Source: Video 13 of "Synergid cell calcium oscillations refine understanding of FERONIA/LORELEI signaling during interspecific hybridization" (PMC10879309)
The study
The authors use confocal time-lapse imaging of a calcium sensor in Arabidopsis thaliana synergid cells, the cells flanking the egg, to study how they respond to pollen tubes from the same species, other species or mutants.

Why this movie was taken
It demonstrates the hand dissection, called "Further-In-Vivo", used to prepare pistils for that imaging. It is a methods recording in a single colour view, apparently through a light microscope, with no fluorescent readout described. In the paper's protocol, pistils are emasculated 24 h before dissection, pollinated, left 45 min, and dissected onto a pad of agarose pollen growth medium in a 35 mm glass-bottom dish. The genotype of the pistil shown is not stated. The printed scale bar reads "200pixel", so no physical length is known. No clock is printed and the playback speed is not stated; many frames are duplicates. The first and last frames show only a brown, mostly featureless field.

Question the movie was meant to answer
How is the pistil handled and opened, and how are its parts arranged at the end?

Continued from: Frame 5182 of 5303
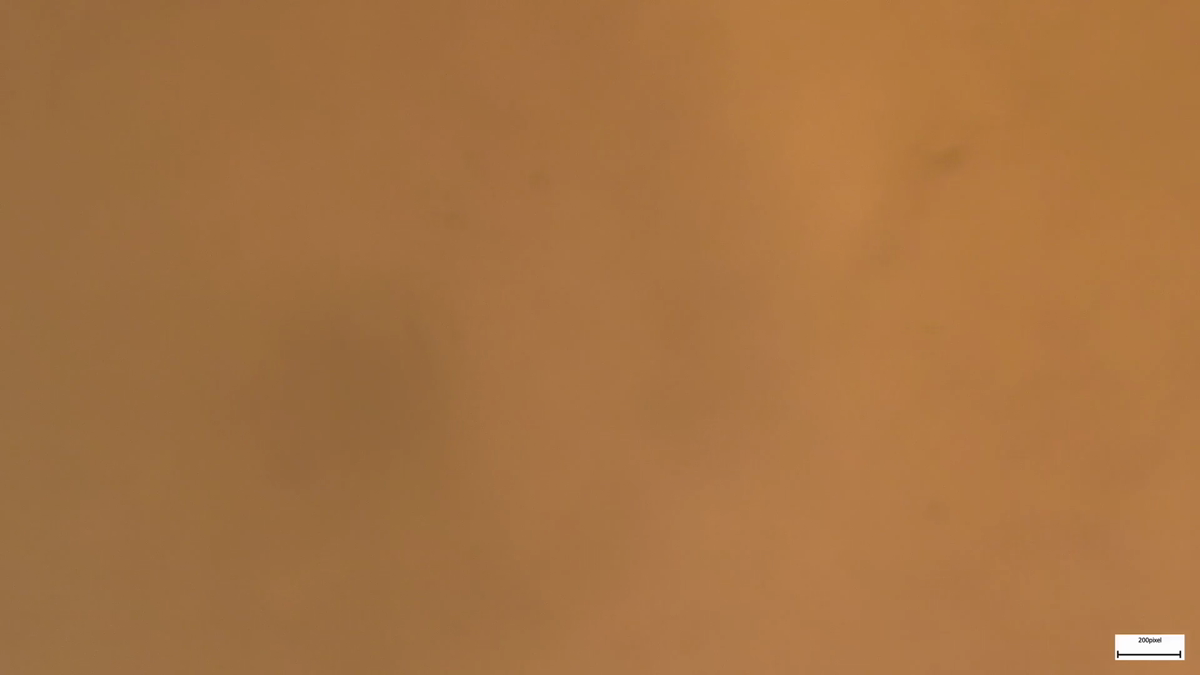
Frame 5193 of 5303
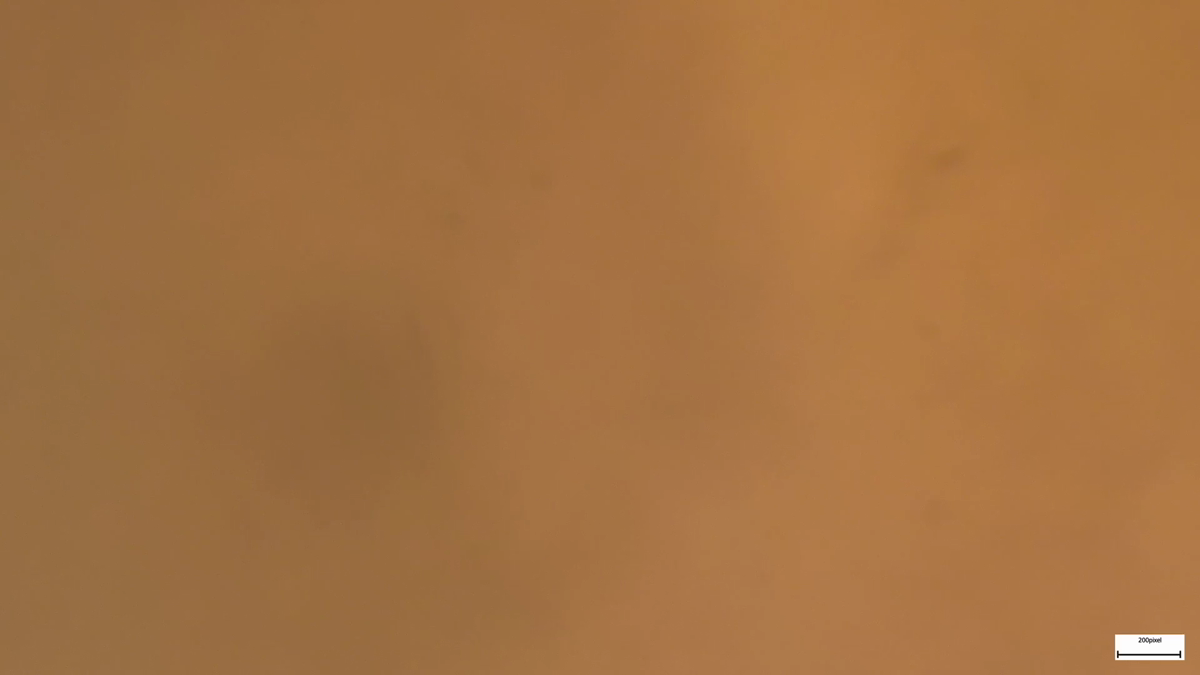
Both opened pistils stay out of view, and nothing in this short interval shows a change in their tissue. The faint blurred patches hold their places and have no stigma, style or beaded row of ovules, so I wouldn't read them as pistil parts or as pollen.

The last clear arrangement still stands: two pistils side by side, each a stigma and short style above two ovule-bearing arms joined below the style. What matters next would be slower than this handling. In intact Arabidopsis pistils, about 17 ovules have a tube on their stalk by 6 hours after pollination (PMC11169409), so the synergids' calcium response would probably come well after dissection, if the tissue stays moist and the junctions still carry transmitting tract. This movie can't test either condition while the pistils are unseen.

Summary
An Arabidopsis pistil guides pollen tubes from the stigma through the style and septum to ovules, where synergids receive them. This dissection exposed ovules while keeping a possible tissue route to them. Times are frame numbers, because playback speed is unknown.

By frame 980, sepals and petals had been pulled away, leaving a closed pistil. The tool's tip then ran lengthwise along the ovary (1486–1585, 1738–1828), probably scoring it, and the wall was opened one side at a time (1936–2143). Forceps peeled one ovule-bearing strand from base toward style (2944–3034), and the tip worked along the remaining midline row (3421–3637). Forceps then gripped the style and lifted stigma and ovules away, leaving the valves and pedicel behind (3763–3790). They set the pistil down on another surface, beside one already flattened there (3889–3934). Its two arms were spread and flattened until about 5095, probably in a water film; the broadening was handling, not growth. I saw no pollen tubes, and synergids and calcium were not visible.

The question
The movie answers this well. The outer organs are removed, the wall is opened, the central tissue is split into two ovule-bearing strands, and the stigma, style and strands are lifted off the valves as one piece. The last clear arrangement (5104–5140) is two such pistils side by side, each a stigma and short style above two arms with ovules, joined below the style. The second pistil was prepared earlier, and its dissection is not shown; an emptied pair of valves near the flower at 478 is probably its remains.

The carry between surfaces is out of view. The new surface is probably the agarose medium. Scoring cuts are inferred from the tip's path. Pollination, intact transmitting tract and ovule health can't be confirmed, and the pistils are out of view from 5167.

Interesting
1. Ovules stayed in rows while their strands were peeled, lifted by the style and flattened (2944–5095). Their stalks and placenta may tolerate substantial pulling. I'm fairly confident about retention, less about undamaged stalks. Test: count ovules on the two arms against the roughly 47 in a Col-0 pistil (PMC11169409), stain for cell death, and score tube entry.

2. The forceps gripped the style, the passage every tube must use (3763–3934), and the septum below it was split into two arms. Tubes could be crushed there, or one arm could get most of the transmitting tract. I'm confident about the grip and the fork, but unsure of any damage. Test: count aniline-blue-stained tubes in each arm, in pistils lifted by the style or slid across without gripping, against unsplit pistils.

3. The new pistil's fork widened about 2.8-fold, film included, between 4024 and 5095, reaching the width of the earlier pistil at 3880. The flattened, wetted form is therefore probably a deliberate endpoint. A film could keep ovules hydrated but might dilute the attractants that ovules release. The film is probable; any effect on guidance is speculation. Test: vary film thickness and measure ovule viability, tube targeting and baseline synergid calcium.

